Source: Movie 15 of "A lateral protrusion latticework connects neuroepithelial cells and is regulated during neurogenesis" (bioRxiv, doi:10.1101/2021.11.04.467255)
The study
The authors transfect scattered cells in the spinal cord of living chick embryos and film the apical ends (endfeet) of neuroepithelial cells in explants. They examine the shape, movement and cytoskeleton of the endfeet and their protrusions.

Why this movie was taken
It is part of the description of actin regulators in endfeet. ENA is a protein involved in actin filament elongation. Neural tubes were electroporated at stage HH10-12 and explants filmed at HH17-18, en face from the apical surface, with no drug treatment. Left panel, green: mNeonGreen-ENA. Middle, magenta: F-tractin-mKate2, which labels F-actin. Right: merge. Labelling is mosaic, so dark areas may contain untransfected cells. The related figure is at the level of the adherens junctions. Frames are maximum projections of deconvolved stacks, every 10 s; the printed clock runs from 00:00 to 10:00 (min:s). No scale bar is visible in the frames supplied.

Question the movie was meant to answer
Where is ENA found within the apical endfeet, how does its distribution compare with that of F-actin, and does either change over time?

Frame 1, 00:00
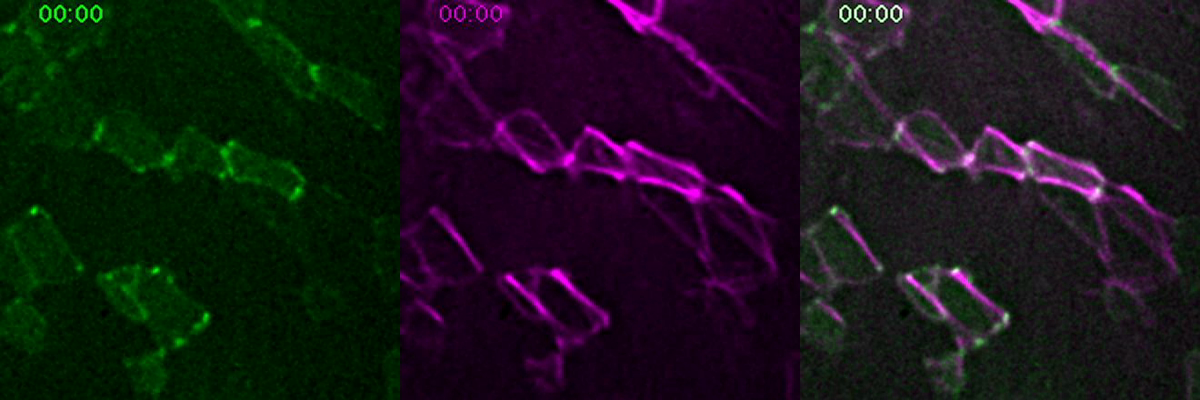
Neuroepithelial cells of the chick neural tube each send a narrow endfoot to the apical surface, where adherens junctions join it to its neighbours. In this tissue a contractile cable of actin and myosin runs just beneath, linked to the cadherin junctions, and actin is needed to keep endfoot dimensions (PMC5653239). Ena/VASP proteins elongate filaments at barbed ends and delay their capping (PMC10340426), so ENA's position suggests where filaments could be growing or anchored. The experiment asks where ENA sits relative to this belt, and whether either pattern shifts within ten minutes.

At the start, the labelled endfeet are polygonal, many elongated, with F-actin outlining their borders unevenly. Thick F-actin runs along the long, roughly parallel sides of several endfeet, while other sides carry much less, so the cortex is not uniform. ENA is distributed differently: it is concentrated in spots at corners, where cells probably meet at tricellular junctions, and along a few short contacts, with weaker signal on long edges and a diffuse pool across the endfoot. Some corners are rich in both, yet several strong F-actin edges carry little ENA, so ENA does not simply follow actin abundance. In cultured epithelial cells the related protein VASP gathers at junctions under tension (PMC4661603), so corner tension is a possible reason. Mosaic labelling hides unlabelled neighbours, and borders shared by two labelled cells may look brighter.

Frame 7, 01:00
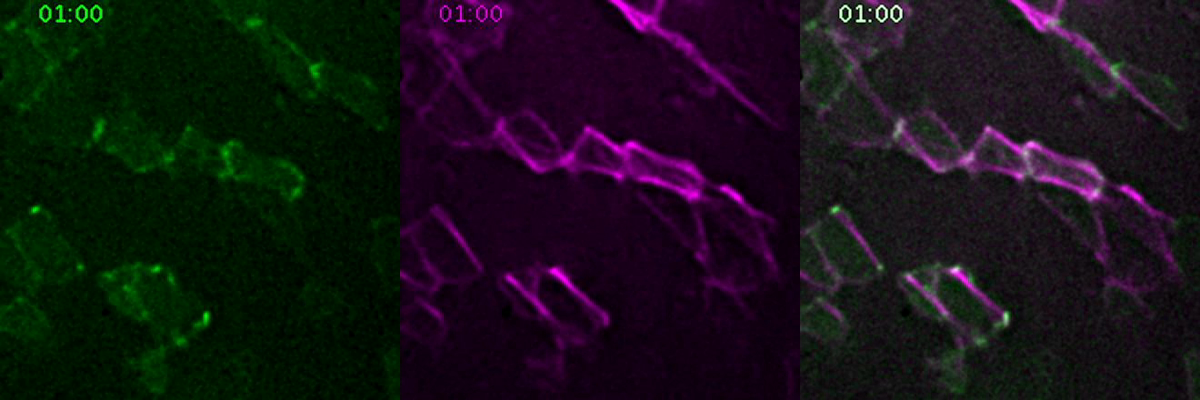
The endfeet hold their shapes and neighbours over this minute, so their junctions appear mechanically balanced. The thick F-actin along the long sides persists, and ENA stays concentrated at corners and some short edges. This persistence supports stable docking sites, although individual ENA molecules may still exchange rapidly within them.

Both signals fall across nearly all labelled endfeet, the brightest F-actin by about a fifth and ENA by about a tenth, which is more likely bleaching than filament loss because it is so general. The contact between the first two endfeet of the central row dims at only slightly more than this rate in both signals and stays intact, so it gives no clear sign of local disassembly. At the far corner of the lower endfoot pair, ENA keeps its initial level while most of the field dims. It sits there as a compact spot with a weaker bead beside it, and F-actin does not rise with it. ENA enrichment at a corner therefore neither requires a matching amount of actin nor demonstrates new elongation.

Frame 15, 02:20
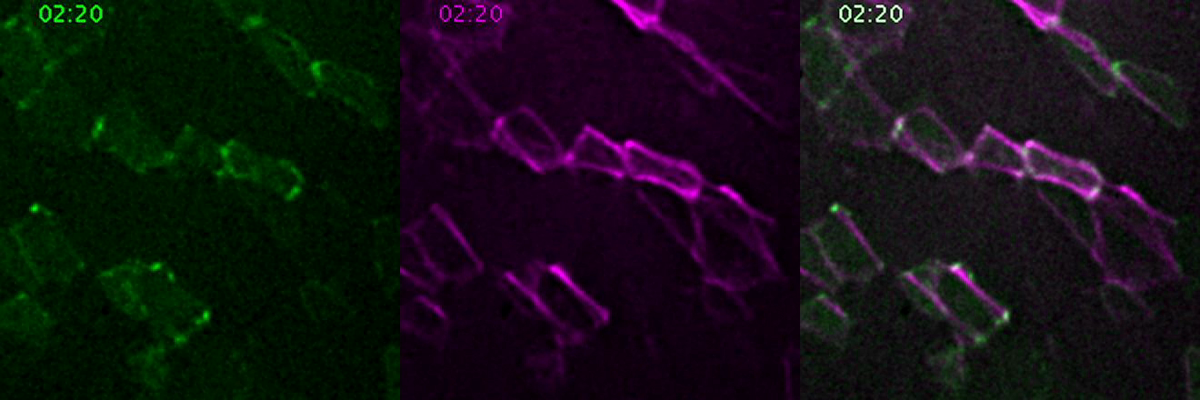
The endfeet of the central row and lower pair keep their outlines and contacts, and ENA stays at the corners it already occupied. At the far corner of the lower pair, the compact ENA spot weakens slightly, by about an eighth, but the weaker bead beside it remains and the arrangement is the same. ENA at the upper corner is unchanged. Corner sites therefore hold ENA for minutes, whether by stable binding or by rapid, balanced exchange, which this movie cannot distinguish.

F-actin changes on a different pattern. In the lower pair, the long side away from the strongest cable gradually dims, by about a fifth since 01:00, whereas the strong cable falls only as much as the field as a whole. This fits a cable anchored at its ends more than ENA-driven elongation along its length, but tension was not measured. In the central row, the contact between the first two endfeet retains a compact F-actin spot.

The large F-actin-labelled endfoot beside that row begins to broaden: its near border, facing a wedge-shaped neighbour, bows outward in its lower half while its far border stays put.

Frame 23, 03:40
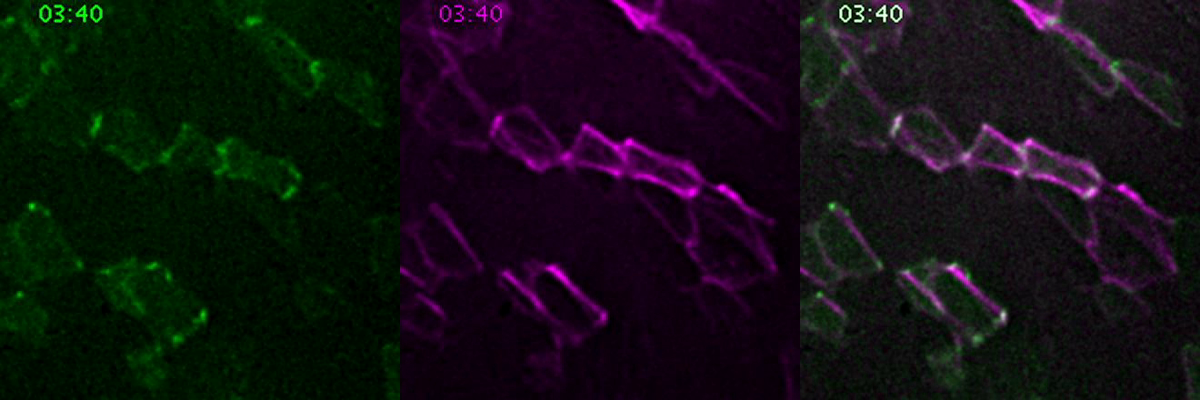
The endfeet maintain their actin-lined borders, and most ENA-rich corners hold steady, consistent with stable docking regions. ENA at the contact between the two upper endfeet stays at its starting level through the interval; a lower value in the 03:40 frame alone is close to the frame-to-frame scatter and should not be read as loss. Slower change is confined to a few sites. Where the triangular endfoot meets the last endfoot of the central row, ENA at the upper corner has declined by about a quarter since the start, more than the general dimming, while F-actin there has not fallen. In the leftmost lower endfoot, ENA persists at the upper corner and becomes clearer at the opposite one, where it had been weak at 02:20.

F-actin in the lower pair is steady: the strong cable persists and the dimmer long side stops fading. ENA gain or loss at a corner therefore has no obvious effect on the adjoining cables over these 80 seconds, although filament turnover within a steady cable would go undetected.

The large endfoot beside the row is now about a tenth broader than at 00:00, as the junction on its near border shifts outward.

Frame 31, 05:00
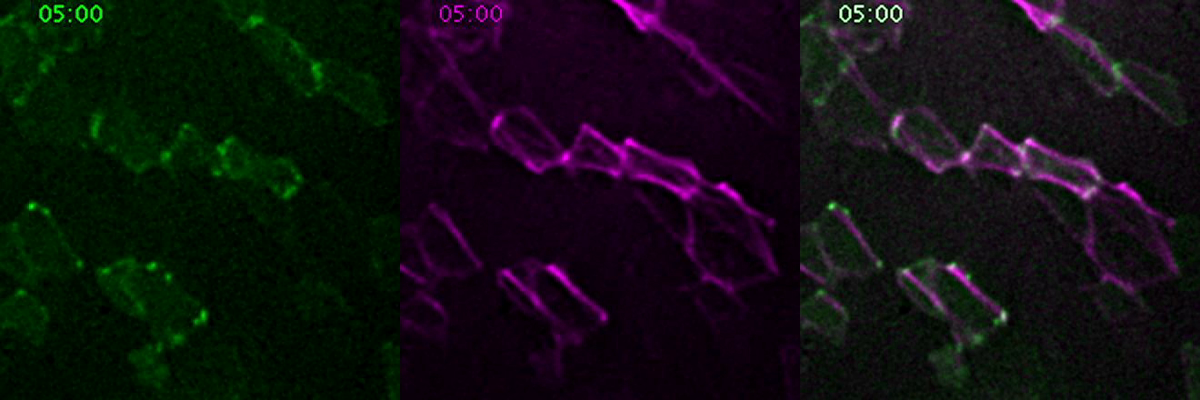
The last endfoot in the central row loses F-actin at the lower corner of its far end while keeping its ENA. F-actin there drops by about a quarter, mostly after 04:00, and looks less compact by 05:00, yet the long sides of the same endfoot are nearly steady. ENA at this corner is unchanged beyond the scatter between frames. Filaments there are probably being disassembled or unbundled locally, and the ENA deposit does not depend on how many filaments lie beside it.

The first endfoot of the row does the reverse: F-actin at its outer end brightens by about a quarter into a thick cap by 05:00, again with no rise in ENA. Local bursts of filament assembly, or of bundling by myosin, could both produce this.

ENA at the corner between the triangular and last endfeet begins to recover while F-actin there stays level, and ENA at the contact between the two upper endfeet is steady. The large endfoot beside the row keeps broadening, now about 16 per cent wider than at the start, while the row endfeet keep their lengths. The change is therefore specific to that endfoot and its near border.

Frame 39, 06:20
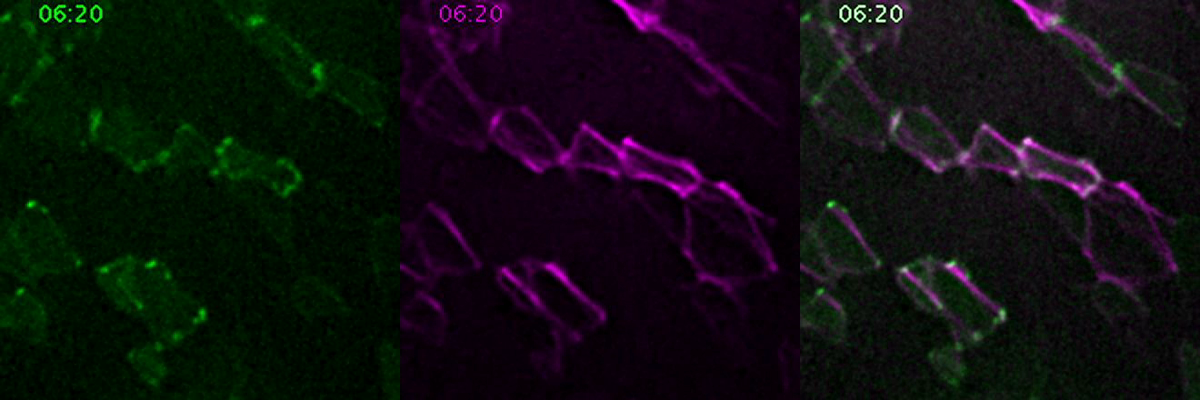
F-actin in the last endfoot of the central row spreads around its far end. A smooth actin arc joins the two far corners at about 05:30 and is still partly present at 06:20, while the lower corner regains only a little of the signal it lost. ENA does not recover with it: the upper far corner is unchanged and the lower one weakens by about a sixth. Filament assembly or bundling around this end therefore proceeds without visible ENA recruitment, although a constant number of ENA molecules could still be elongating filaments.

In the first endfoot, the actin cap at the outer end fades by about 30 per cent after its peak near 05:00, with ENA steady, so the cap was a pulse lasting a couple of minutes. ENA at the corner between the triangular and last endfeet returns to about its starting level, and the triangle's peak keeps its ENA. In the lower pair, ENA corners and the strong cable persist.

The large endfoot beside the row is now about a fifth broader than at 00:00, its near border bowed smoothly towards the wedge-shaped neighbour.

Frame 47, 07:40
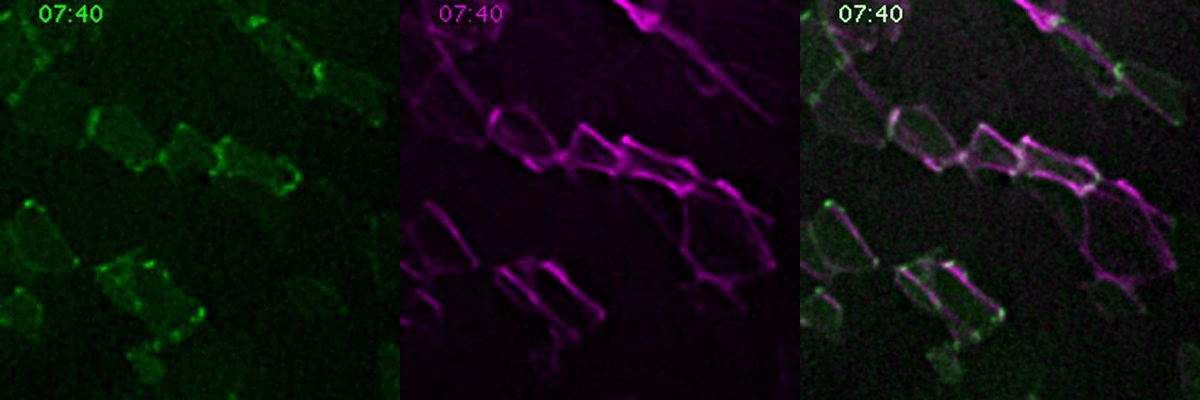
F-actin and ENA move in opposite directions at the far end of the last endfoot in the central row. The actin arc between the far corners thins by about a quarter, leaving F-actin concentrated at the lower corner, while ENA at the upper far corner strengthens by roughly 30 per cent. Filaments there are probably being removed or drawn towards the lower corner as ENA accumulates at the other. An equal change of focus would be expected to dim both, so it explains this poorly.

In the first endfoot of the row, F-actin dims along the side facing the triangular endfoot by about a fifth, more than the general fading, yet ENA stays bright at the opposite end. ENA at the triangle's peak becomes slightly stronger. In the lower pair, ENA remains at opposite corners of the strong cable, which fades only with the rest of the field. ENA occupancy and actin abundance can thus diverge.

The large endfoot beside the row broadens more slowly, while the far border of its wedge-shaped neighbour has become faint in F-actin. The row endfeet keep their outlines.

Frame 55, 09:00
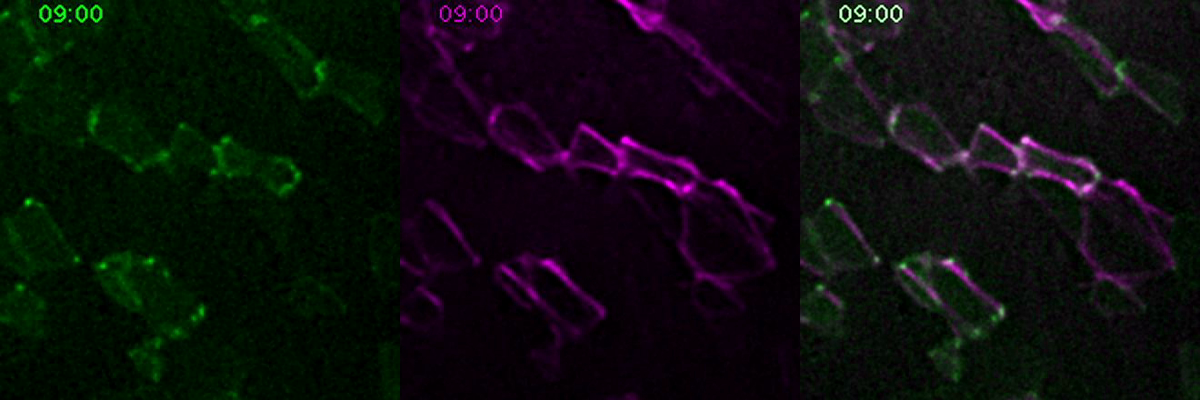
The last endfoot of the central row keeps ENA spread around its far end, where the two corners are now about equally bright. The spots look joined into a small loop in single frames near 08:30 and 09:00, but the arrangement over these 80 seconds is an open bracket. F-actin is distributed differently: it stays concentrated at the lower corner and brightens along the adjoining part of the lower side, forming two dense segments. Filaments are probably being bundled on that side while ENA occupies sites around the whole end.

F-actin also strengthens by nearly a tenth along the triangular endfoot's border with that last endfoot, although most of the field fades. At the outer end of the first endfoot it instead falls by about a quarter, and ENA there does not weaken. In the lower pair, the strong cable persists and ENA becomes somewhat brighter at the left corner.

The large endfoot beside the row has nearly stopped broadening, at about a quarter wider than at 00:00. Cortical actin is thus being gained and lost locally, with little matching change in ENA.

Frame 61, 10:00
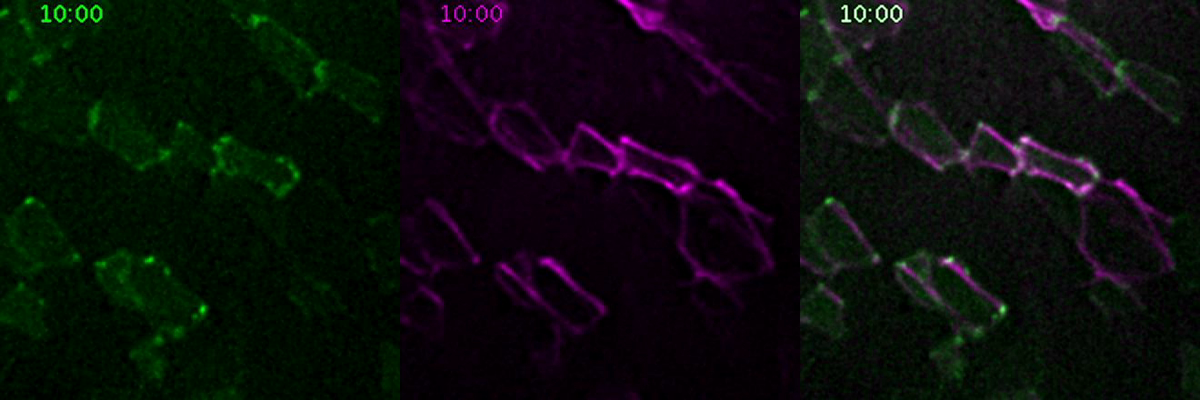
The first endfoot of the central row loses F-actin at both ends in the last minute, by about a quarter at each, more than the general fading, while ENA there stays level and the contacts hold. ENA at the far end of the last endfoot remains an open bracket of spots, and F-actin stays concentrated at the lower corner and along both long sides. In the lower pair, ENA remains in compact spots at the upper and far corners, with the strong cable between them. The large endfoot beside the row stops broadening.

Over the whole movie, ENA favours corners and short ends, whereas F-actin also forms long side cables. Most ENA corners vary by little more than frame-to-frame scatter; the clear exceptions are slow, such as the shift from the lower to the upper corner of the last endfoot's far end. F-actin at corners rises and falls over one to three minutes, usually without ENA. This fits persistent ENA anchorage sites beside a more changeable actin cortex, but neither ENA's binding rate nor filament elongation was measured.

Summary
Neuroepithelial endfeet are joined at adherens junctions, where cortical F-actin supports their polygonal outlines. ENA, which can promote barbed-end elongation, may mark sites of filament growth or anchorage. At 00:00, F-actin runs unevenly around the endfeet, with strong cables along many long sides, while ENA is concentrated at corners and short ends above a weaker diffuse pool. Most ENA corners then hold steady to 10:00, varying little beyond frame-to-frame scatter. F-actin is more changeable: a cap at the outer end of the first endfoot in the central row brightens by about a quarter by 05:00 and fades by 06:20, and the last endfoot loses F-actin at one far corner by 05:00 and forms an arc around that end at about 05:30, without matching changes in ENA. ENA also shifts slowly at a few sites, notably from the lower to the upper corner of that far end. The labelled row and lower-pair endfeet keep their contacts and general shapes. The large F-actin-labelled endfoot beside the row instead broadens by about a quarter, mostly between 01:00 and 07:40.

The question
The movie answers this largely. ENA is enriched in spots at endfoot corners and along short ends, with a weaker diffuse pool; VASP, in a companion movie of the same study, also sits in corner spots. F-actin overlaps ENA at some corners but also forms long side cables with little ENA between their ends (00:00, 02:20 and 10:00). ENA's pattern is mostly stable over ten minutes, whereas F-actin at corners and ends fluctuates over one to three minutes, and the two usually change independently. Both signals dim over the movie, F-actin more, probably by bleaching, so only departures from that trend are informative. Mosaic labelling prevents firm identification of every tricellular junction, and projection and focus limit the reading of faint spots. The movie does not show whether ENA elongates filaments, anchors them or follows them.

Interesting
1. The large endfoot beside the central row broadens by about a quarter as its near border bows outward and its far border stays in place. The wedge-shaped neighbour, weakly labelled for ENA, narrows a little and its other border fades in F-actin. The endfoot may be expanding apically at that neighbour's expense. Confidence is good for the border's movement and low for the cause, because focus could contribute. Membrane labelling of all cells with volumetric segmentation would test this.

2. That endfoot has clear F-actin borders but no mNeonGreen-ENA detectable above background. Its actin may need little ENA, but unequal plasmid uptake or endogenous ENA is an equally plausible explanation. The difference is clear, its cause is not. ENA immunostaining and knockdown in single cells would separate these.

3. Several endfeet share a long axis, with strong cables on their long sides and ENA at their ends. This could reflect planar-polarised tension. Confidence is moderate for the pattern and low for tension, since the tissue axes are not given. Mapping orientation against the body axis, imaging myosin and laser-cutting long and short sides would test it.

